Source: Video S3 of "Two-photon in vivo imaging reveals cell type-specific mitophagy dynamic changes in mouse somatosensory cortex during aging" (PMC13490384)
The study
The authors use two-photon imaging in awake, head-fixed male wild-type mice to measure mitophagy (removal of mitochondria by autophagy) in neurons and astrocytes of layer 2/3 somatosensory cortex, in early-aged (2–3 months) and old-aged (18–20 months) animals, and test nicotinamide riboside in the old-aged group.

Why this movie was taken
It is the example recording of astrocytes in an early-aged mouse; companion movies cover neurons and old-aged mice. A virus (rAAV-GFAP-mt-Keima) drives the mitochondria-targeted, pH-sensitive protein mt-Keima in astrocytes. Excitation at 800 nm was chosen to favour mt-Keima in acidic compartments (mitolysosomes), shown in red. Single mitochondria are not resolved. One panel, seen through a cranial window; the mouse can move on a freely spinning disc. The paper's recordings were 5 min at about 1 Hz; the label says 10x speed. No clock is printed. The scale bar length is not stated for the movie (10 µm in the related figure).

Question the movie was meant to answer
Where is the acidic mt-Keima signal in astrocytes of a living early-aged mouse, and how does it behave over minutes?

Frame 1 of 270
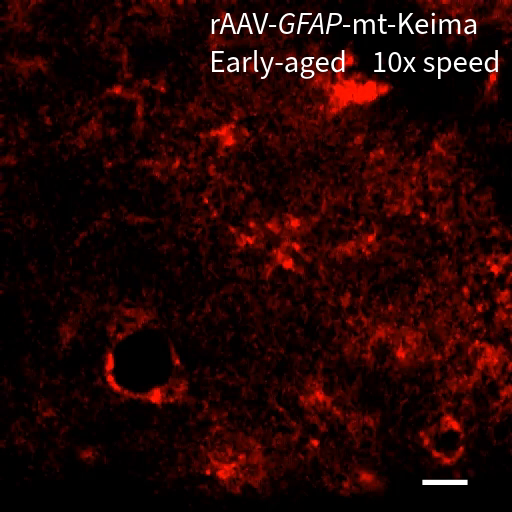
Astrocytes of layer 2/3 cortex fill the space between neurons with a bushy territory of fine processes and send endfeet onto blood vessels, so their mitochondria are spread from the soma to the vessel wall. When a mitochondrion is damaged or surplus, the cell encloses it in an autophagosome that fuses with acidic lysosomes. mt-Keima resists lysosomal proteases and shifts its excitation at low pH (PMC6008047), so it keeps reporting after delivery; 800 nm favours that acidic pool. The recording asks where this pool sits in early-aged astrocytes and whether it changes over minutes in an awake mouse.

At the start, the astrocytes already hold acidic mt-Keima, unevenly distributed. Compact bright clusters with short radiating extensions are probably somata and main branches, where lysosomes tend to gather, while a dim mesh between them fits fine processes. Endfeet carry signal too: they form a broken, locally thickened rim around an unlabelled round vessel lumen. A smaller ring, well away from this vessel across the field, may be a capillary, or a soma around its nucleus. Patchiness may also reflect uneven viral expression, and some dim signal could be neutral-pH mt-Keima, since 800 nm favours the acidic form without excluding the other. One frame shows accumulated mitolysosomal signal, not the rate of mitophagy.

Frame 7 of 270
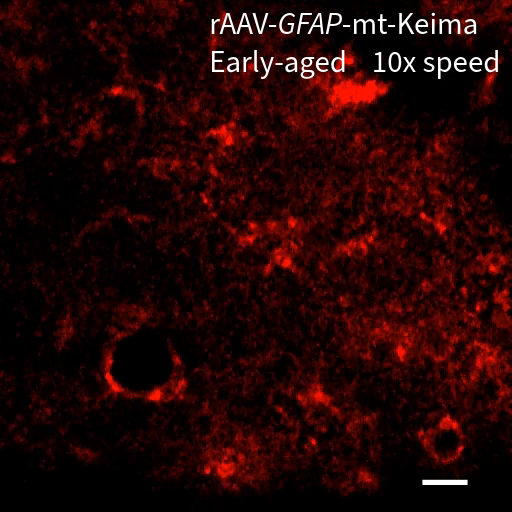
The astrocytes keep their acidic mt-Keima pool in place, but only about two seconds have passed: each scan is held for three frames, so frame 7 is the third scan if scans run at about 1 Hz. The bright clusters taken as somata and main branches persist, as does the perivascular endfoot rim, and the large vessel's lumen shows no clear change in calibre. Stability is expected if the signal is an accumulated store, because engulfing a mitochondrion, fusing with lysosomes and acidifying generally takes minutes or longer.

Two local changes are larger than photon noise in a single scan. A short segment in one territory's mesh brightens by more than half in the last scan, and the upper stretch of the brighter endfoot wall dims and then partly refills. Brain movement through the imaging plane is the likelier cause, since shifts of several microns in depth occur in awake mice (PMC7318612), although a passing group of organelles could brighten the segment. The rest of the mesh flickers no more than photon noise would make it, so it reports no organelle movement.

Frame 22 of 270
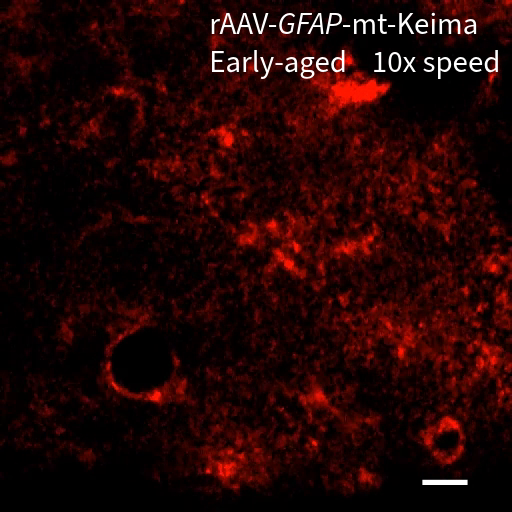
The astrocytes still hold their acidic mt-Keima in the same places, with no sustained gain or loss that would indicate new mitolysosomes or their clearance. The bright putative somata and the central branched cluster persist for about another five seconds, and the large vessel keeps its calibre, so its endfeet show no sign of following a dilation or constriction.

The short segment that stood out in the previous note returns to its usual brightness within one scan, about a second, which is too brief for a mitolysosome group to form and be cleared. The endfeet on the large vessel dim on both sides by about a third, more than photon noise explains, while their compact patch stays bright. Movement of the wall relative to the plane is the likelier reading, because clearance would not be expected to act this fast. The central cluster's arms look different from scan to scan, but only to the extent expected from photon noise, so they give no evidence of remodelling.

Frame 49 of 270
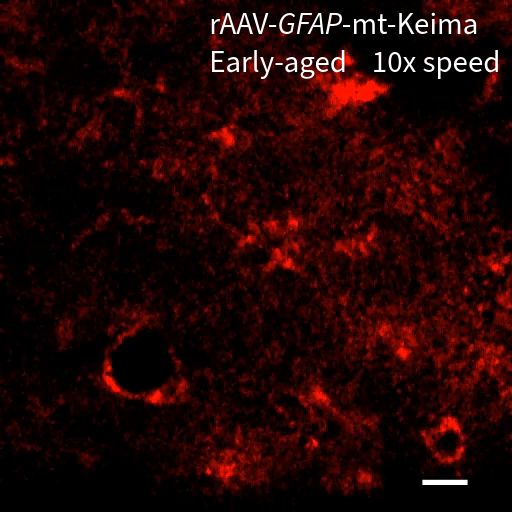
The astrocytes hold their acidic mt-Keima in the same places for about another nine seconds, with no lasting gain or loss. In one territory above the smaller ring, a compact bright spot seems to dim, merge with the surrounding mesh and stand out again beside the same branch. Its brightness varies no more than photon noise would make it vary, so this is best read as a stationary mitolysosome store seen in noisy scans, and it reports neither clearance nor movement.

The endfeet do vary beyond noise. The brighter side of the large vessel's rim climbs by about half and slips back within a scan or two, while the compact thickened patch holds and the lumen keeps its calibre. The acidic pool therefore appears to reside locally at the vessel wall, sampled differently from one scan to the next, with no visible traffic toward a soma. Slow delivery or degradation could still balance out unseen, because this signal reports the size of the pool, not its turnover.

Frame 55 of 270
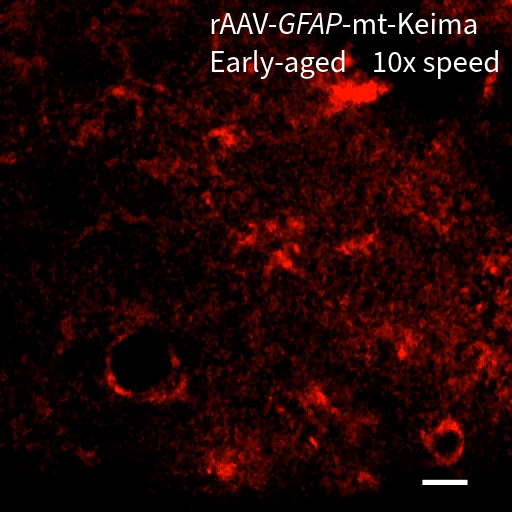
The astrocytes keep their acidic mt-Keima pool in the same territories over about two seconds, but the endfeet show an abrupt change in the last scan. The compact patch on the large vessel's rim, bright in the scan before, spreads into a dimmer band with a little over half its former brightness. The upper stretch of wall thins with it, while the neighbouring lower stretch stays bright and the lumen shows no clear change in calibre. That qualifies my last note: not every thickening of the rim holds its appearance.

A drop this large within about one second is far faster than mitolysosomes could be digested, so this part of the wall has probably moved partly out of the plane. The change is local, since most of the field stays the same, which suggests displacement at the vessel more than a shift of the whole slice. A shift of lysosomes within the endfoot cannot be ruled out, but nothing here shows mitochondria being newly delivered or degraded.

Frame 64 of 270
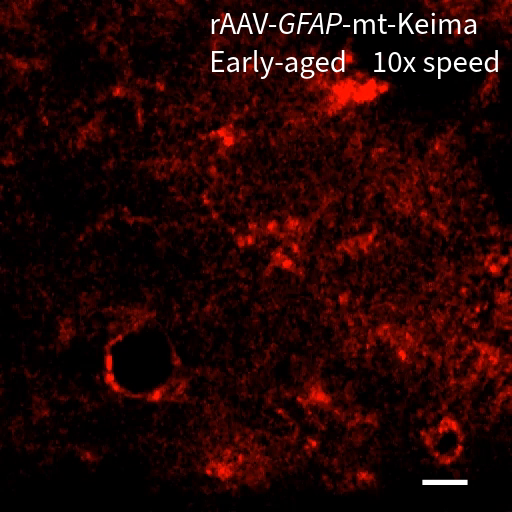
The endfeet on the large vessel kept their acidic mt-Keima store, since the stretch of rim that had spread into a dim band regains its compact patch in the very next scan, about one second later. The upper wall refills in the same scan and stays brighter for the rest of this interval of about three seconds. The fading I described last time was therefore not a lasting loss of mitolysosomes: a local pool most likely slipped partly out of the plane and came back. The lumen shows no clear calibre change, so vessel dilation or constriction is a less likely cause than slight movement of the tissue or vessel wall.

Elsewhere the astrocytes look steady within photon noise. The central cluster seems to break into separate spots, and a faint beaded strand shows between it and the cluster above, but both were there in earlier scans. The strand may be mitolysosome groups along an astrocyte branch; it neither extends from an end nor carries visible traffic.

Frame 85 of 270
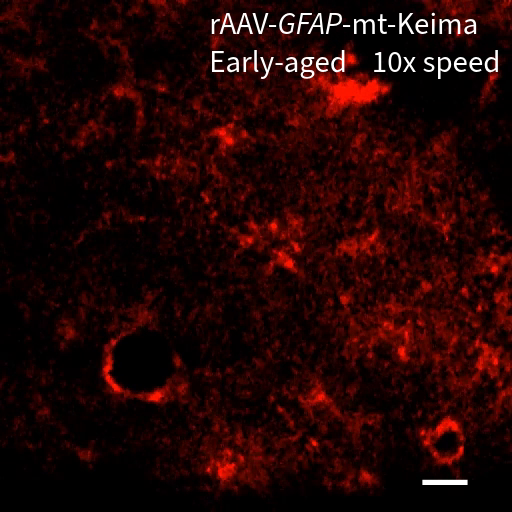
The astrocytes still hold their acidic mt-Keima where it was over about seven seconds. The endfeet change most: the upper stretch of the large vessel's bright wall repeatedly dims and refills, by a factor of about two between scans, and ends as a more continuous band, while the opposite side stays thin and the lumen keeps its calibre. The opposite wall does not brighten and dim in step, so the whole plane cannot simply be rising and falling. Pulsation of the vessel, caught at a random phase about once a second, may contribute, though that is a guess. The uneven loading around the vessel persists throughout, which suggests that some endfoot regions hold more mitolysosomes, or simply express more reporter, than others.

The central cluster's spots and branches stay in place, and their joining and loosening is no larger than photon noise. The beaded strand above it also stays within noise, and its beads do not visibly travel, giving no evidence of transport toward a soma.

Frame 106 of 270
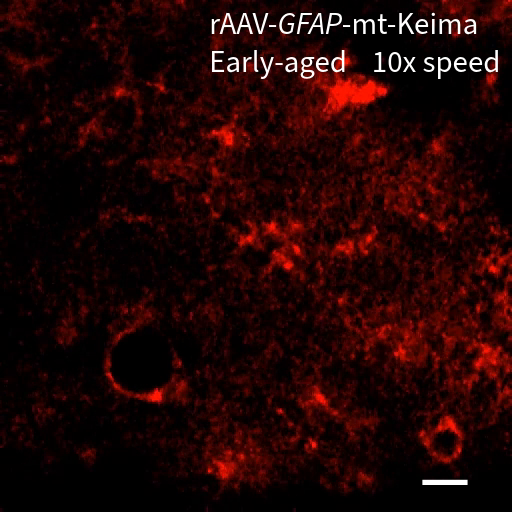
The astrocytes keep most of their acidic mt-Keima over about seven seconds, but one part of the field begins a loss that does not simply flicker. A compact patch between the smaller ring and the territory at the field's edge dims by roughly 40%, and that territory and the ring's wall fade by about an eighth. The compact spot above the smaller ring and the endfoot patch on the large vessel do not fade with them, so bleaching is an unlikely cause. A gradual change in the depth of the sampled tissue is more likely than mitolysosome clearance in several neighbouring cells within seconds, though a real local loss cannot be excluded yet.

On the large vessel, the bright wall swings up and down and ends as a narrow line, while the lumen keeps its calibre. The short mesh segment that flashed near the start brightens again for one scan in the same place. A fixed structure crossing the plane would do this, as could organelles passing the same spot. The central branched cluster persists.

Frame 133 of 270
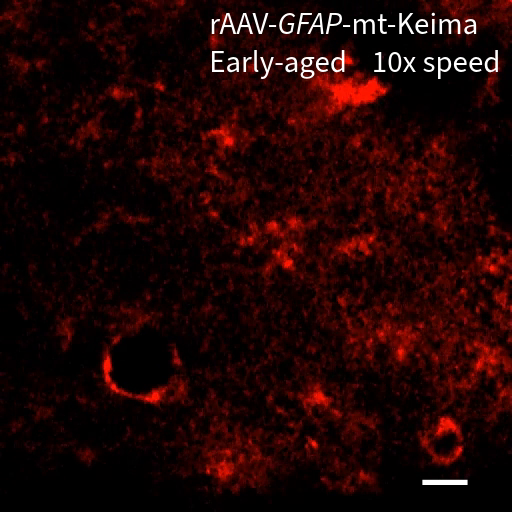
The endfeet on the large vessel still hold the acidic mt-Keima store that had thinned last time. The narrowed upper wall doubles in brightness in the next scan, fades again just after, and has refilled by the end of this interval of about nine seconds, while the lumen shows no clear calibre change. The same wall losing and regaining signal within a second supports a resident mitolysosome pool slipping in and out of the plane, not clearance followed by new mitophagy.

The cells near the field's edge behave differently. The compact patch beside the smaller ring stays at the lower level it had just reached, and the neighbouring territory stays dimmer too, so this is a sustained change, unlike the vessel's flicker. It probably reflects a slice that has settled at a new depth. The compact spot above the smaller ring and the central cluster stay within photon noise, so there is no evidence of loss across the field. Slow turnover would remain hidden.

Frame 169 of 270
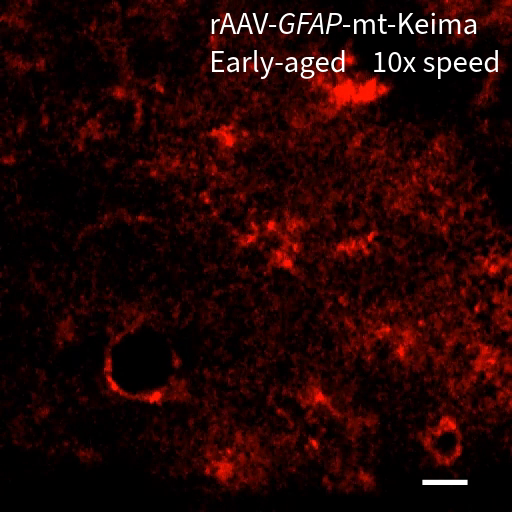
The astrocytes keep their acidic mt-Keima in the same somata, branches and endfeet for about another twelve seconds. The compact spot above the smaller ring and the short cluster next to the central arbor vary no more than photon noise. The cells that dimmed near the field's edge stay dim: the compact patch remains at a little over half its starting level, and the adjoining territory recovers only slightly. More than halfway through the recording, the main pools are still where they began, as expected if mitolysosomes outlast the seconds-scale flicker.

At the large vessel, the compact patch of endfoot signal stays bright while the two walls fluctuate separately. The sparser side nearly disappears for a couple of scans midway and then returns, and the lumen keeps its calibre. A fine curved strand beyond the vessel stays traceable. It is probably an astrocyte process, or endfeet along a small vessel; it does not visibly grow from one end, and no bright spots travel along it. Slow, balanced delivery and degradation would still be hidden.

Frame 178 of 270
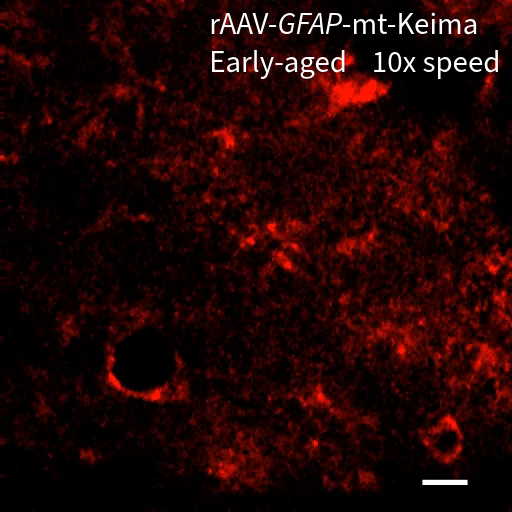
The astrocytes keep their acidic mt-Keima in the same somata, branches and endfeet over about three seconds, but the last scan is displaced. A narrow strip of edge filling along one image margin shows that motion correction shifted the image, and at the same moment the lower part of the large vessel's bright wall gains about a third while the territory near the field's edge loses a sixth. Opposite changes in separate cells within a second fit tissue movement better than mitophagy. The endfoot patch and lumen calibre hold.

The curved strand beyond the vessel, the central arbor and its neighbouring cluster look broken up, but their signal stays within photon noise, so they have probably not changed. The small dark gap in the mesh above the smaller ring is also a lasting feature, present since the start and only easier to see in some scans. It could be a capillary or a neuronal process that the astrocyte surrounds; it is not a fresh clearing of mitolysosomes.

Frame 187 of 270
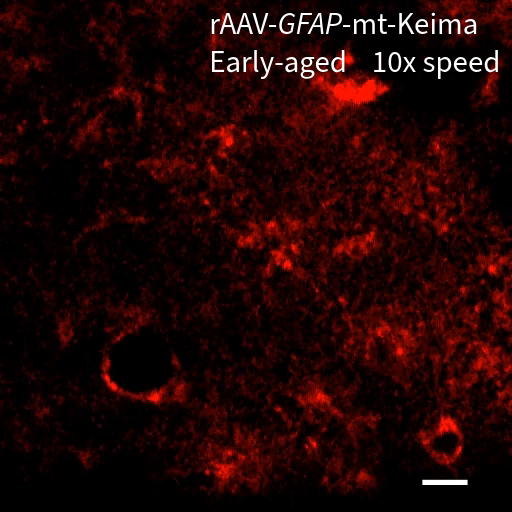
The astrocytes keep their acidic mt-Keima in the same somata, branches and endfeet over about three seconds, as the displaced tissue settles. On the large vessel, the bright wall loses about 40% over successive scans, while the thin rim can be followed farther around and the lumen keeps its calibre. The territory near the field's edge, which had dropped with the movement, recovers by the end. Signal falling at one site and returning at another fits endfeet and branches being cut at a different depth, without redistribution of mitolysosomes, though short-range lysosome movement cannot be excluded.

The curved process beyond the vessel is traceable along its old course, with no change beyond photon noise. The dark gap above the smaller ring seems to fill with mesh in the last scan, but by no more than noise would allow. It is therefore probably still there, and a fixed unlabelled structure remains the likeliest reading, with its identity unknown.

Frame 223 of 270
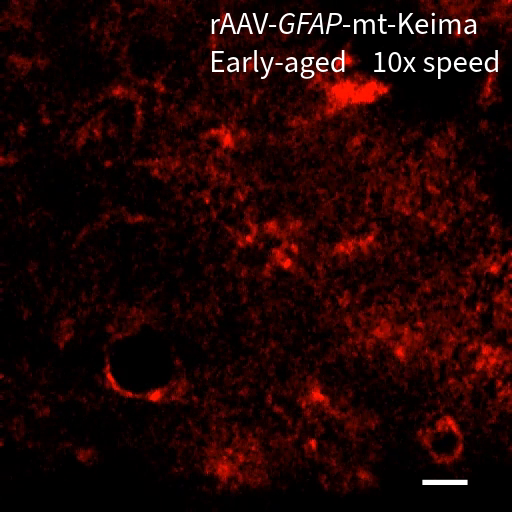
The astrocytes maintain their acidic mt-Keima pool in the same somata, branches and endfeet for about twelve seconds more, so any net mitolysosome formation or clearance stays too slow to register. In the territory above the smaller ring, the compact spot holds its place, and the curved process beyond the large vessel stays traceable along its old course.

The two vessel-like profiles change mainly in their walls. The smaller ring's wall ends about a fifth dimmer, its thick cap included, but its outer outline barely moves. A dilating capillary would be expected to push that outline outward, so a different slice through the wall is likelier; whether this is endfeet or a soma around its nucleus remains open. On the large vessel, the upper part of the bright wall twice thins to a faint line, midway and at the end, and recovers only in between, yet the compact patch stays bright and the lumen shows no clear calibre change. The cells near the field's edge remain at their lower level.

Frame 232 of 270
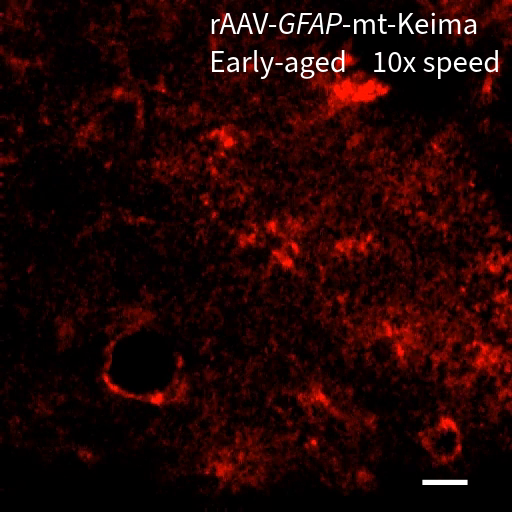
The astrocytes keep their acidic mt-Keima pool in the same somata, branches and endfeet over about three seconds, with the clearest change again in the endfeet. On the large vessel, the upper part of the bright wall, which had thinned to a faint line, nearly triples in brightness in the next scan and then partly fades. A short arc on the previously sparse side brightens more gradually, and the lumen shows no clear calibre change. Such recovery within a second means the wall's acidic store was still there and was probably out of the plane.

In the territory above the smaller ring, the small dark gap looks rounder at the end, with the persistent compact spot on one side. These differences are within photon noise, and the gap has been there since the start, so its sharper outline is no sign of clearance. A fixed unlabelled structure, such as a capillary or neuronal process, remains likelier than cleared mitolysosomes. The curved process beyond the vessel also stays within noise.

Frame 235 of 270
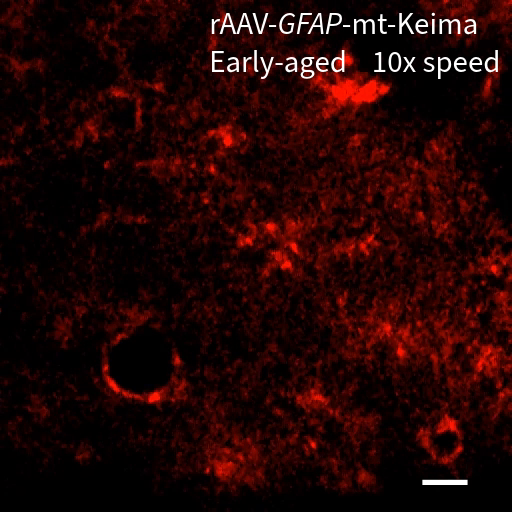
The astrocytes keep their acidic mt-Keima pool in place across a single scan step, about one second. The short cluster beside the central arbor looks dimmer along the half facing the arbor, but by only about a fifth, close to the photon noise of one scan, so it need not have changed at all. Clearing half a cluster of mitolysosomes in a second would in any case be implausible.

Above the smaller ring, both bright patches remain, while the gap beside them loses its round outline and blends into the uneven mesh. Scan noise is enough to do this, so the gap's momentary shape says little about what fills it, and my capillary or neuronal-process reading stays unproven.

The large vessel's endfeet keep their compact patch, and the arc on the sparser side brightens by about half with no clear calibre change. That gain exceeds noise and probably reflects the wall moving through the plane. Short-range lysosome movement remains possible, but no pool visibly travels.

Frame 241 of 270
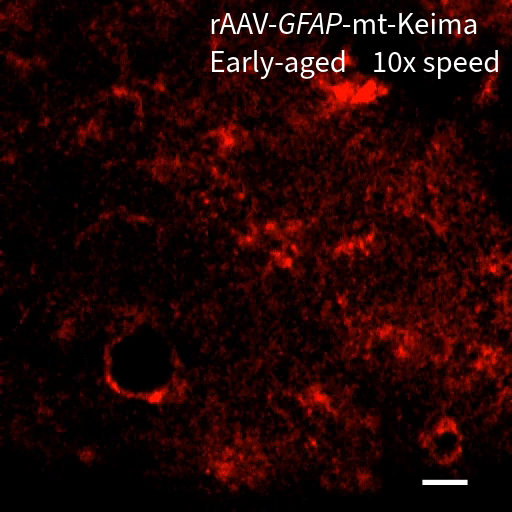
The astrocytes keep their acidic mt-Keima pool in place over about two seconds. The half of the short cluster facing the central arbor regains its earlier brightness, so the whole cluster is again a beaded strip along its old course. The rise is only modestly larger than photon noise, so a slight tilt of the branch and noise are both adequate explanations; new mitophagy would be unlikely to restore the same outline so fast.

On the large vessel, the endfoot arc on the sparser side weakens by about a third, undoing the gain of the previous second, while the compact patch stays bright and the lumen shows no clear calibre change. The acidic store in this wall therefore looks resident and intermittently in view. The curved process beyond the vessel and the mesh on the far side of the cluster do not change beyond noise, so I cannot claim that any branch newly appears there. Brief local lysosome movement could still contribute to the endfoot change.

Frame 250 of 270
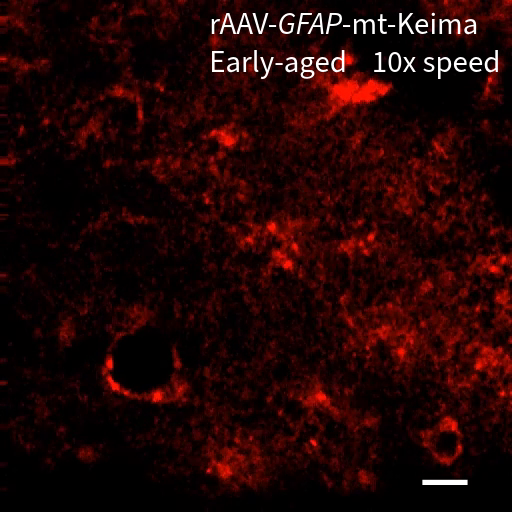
The astrocytes keep their acidic mt-Keima in the same somata, branches and endfeet over about three seconds, and the last scan again shows that the tissue moved. Streaks along one image margin look like edge filling after motion correction, in a wider strip than at frame 178, and several structures change with them. The large vessel's bright endfoot band breaks into beads, though its lower part gains signal, and the arc on the sparser side doubles in brightness after dimming, while the lumen shows no clear calibre change. The cluster beside the central arbor, bright one scan earlier, loses more than a quarter of the signal in its arbor-facing half and splits into spots along its old course.

The curved process beyond the vessel dims early and has largely returned by the end. The compact spot above the smaller ring and the faint beading between it and the arbor vary no more than photon noise. Nothing here requires new mitophagy or clearance, although small lysosome movements could be hidden by the motion.

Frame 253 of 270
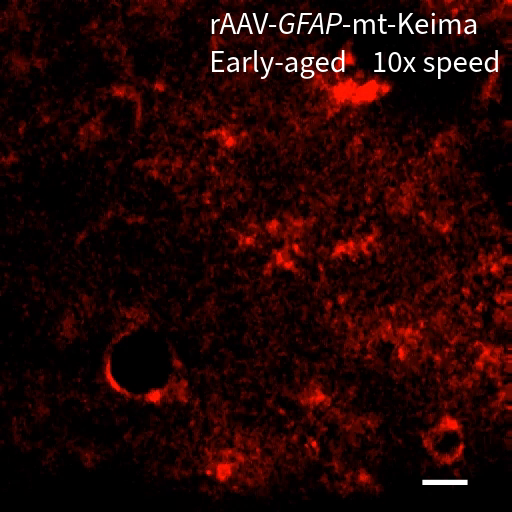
The astrocytes show, within a single scan step of about one second, that signal which had faded was not destroyed. Edge-filling streaks now lie along the opposite image margin, so the tissue has swung back the other way, and with it the territory near the field's edge returns to the brightness it had at the start of the recording. The smaller ring's wall and thick cap brighten by about a quarter. The cluster beside the central arbor rebounds well beyond photon noise into a continuous beaded strip.

Recovery in separate cells together with a reversal of tissue position is what resident mitolysosomes would show if movement carried them back into the plane; renewed mitophagy would be unlikely to do this in a second. The compact patch between the edge territory and the ring does not recover, so its earlier loss is less fully explained. On the large vessel, the endfoot beads merge into a smooth crescent with no clear calibre change. The dark gap above the smaller ring stays beside its persistent spot, still unidentified.

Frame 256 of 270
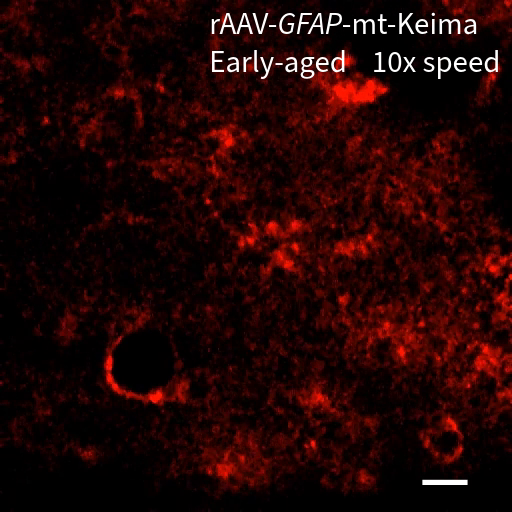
The astrocytes keep their acidic mt-Keima pool in the same somata, branches and endfeet, while the brief return to the earlier view ends within one scan, about a second. The edge-filling streaks are gone, so the sideways swing has relaxed, and the cells that had brightened with it fall back together. The compact patch in the territory nearest the field's edge spreads into its mesh, the smaller ring's thick cap loses almost a third of its signal, and the cluster beside the central arbor dims along its old course.

This matched rise and fall ties the lower signal in these cells to tissue position, and argues that most of it is a geometric effect, not mitolysosome clearance. The smaller ring's cap thins without the outer outline widening, which also favours a different cut through the wall over dilation. The large vessel's upper wall doubles in brightness and joins its compact patch as a more continuous band, with no clear calibre change. Small lysosome movements could still be hidden.

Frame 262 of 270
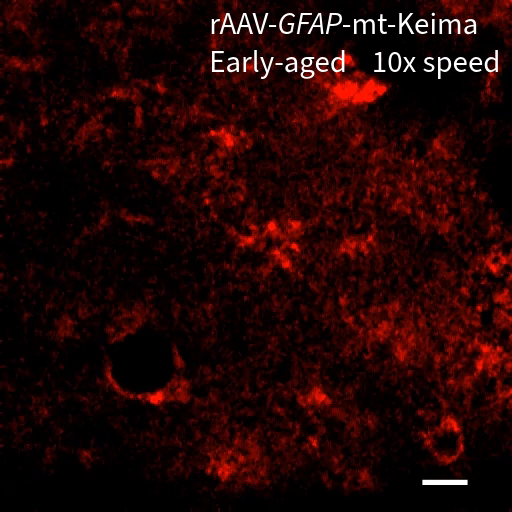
The astrocytes keep their acidic mt-Keima pool in the same somata, branches and endfeet over about two seconds, while the endfeet on the large vessel change most. The upper part of the bright wall falls to about a fifth of its brightness in the last scan, and the lower part loses almost half over the interval, while the arc on the sparser side doubles. The compact patch stays bright and the lumen shows no clear calibre change. Opposite walls changing in opposite directions fit a different cut through resident mitolysosomes, or a small sideways displacement of the vessel, better than their redistribution.

In the territory above the smaller ring, the compact spot varies within photon noise. Two small dark profiles stand out at the end in and beside the bright territory to its right. The one beside it was already there in earlier scans, so it has not just opened by clearance; it is perhaps a capillary or neuronal process that the astrocyte surrounds. The smaller ring stays at its lower brightness.

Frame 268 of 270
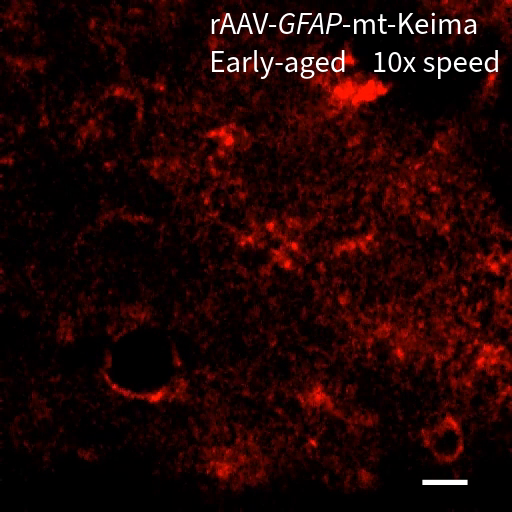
The astrocytes near the end of the recording with most of their acidic mt-Keima pool still in the somata, branches and endfeet where it began about a minute and a half earlier. Over the last two seconds, the upper part of the large vessel's endfoot wall refills within one scan and then opens again to a thin crescent, with the lower part still dim and the lumen showing no clear calibre change. Such quick reversals fit resident mitolysosomes crossing the plane, not clearance and renewed mitophagy. The cluster beside the central arbor and the mesh around the compact cluster between the two vessel-like profiles vary only within photon noise.

The sustained exception is near the field's edge, where the compact patch ends at about half its starting brightness, and the adjoining territory and smaller ring are about a sixth dimmer. The brief recovery of the latter two when the tissue swung back suggests a drift in sampled depth. The signal supports a persistent store, but cannot give the rate of mitophagy.

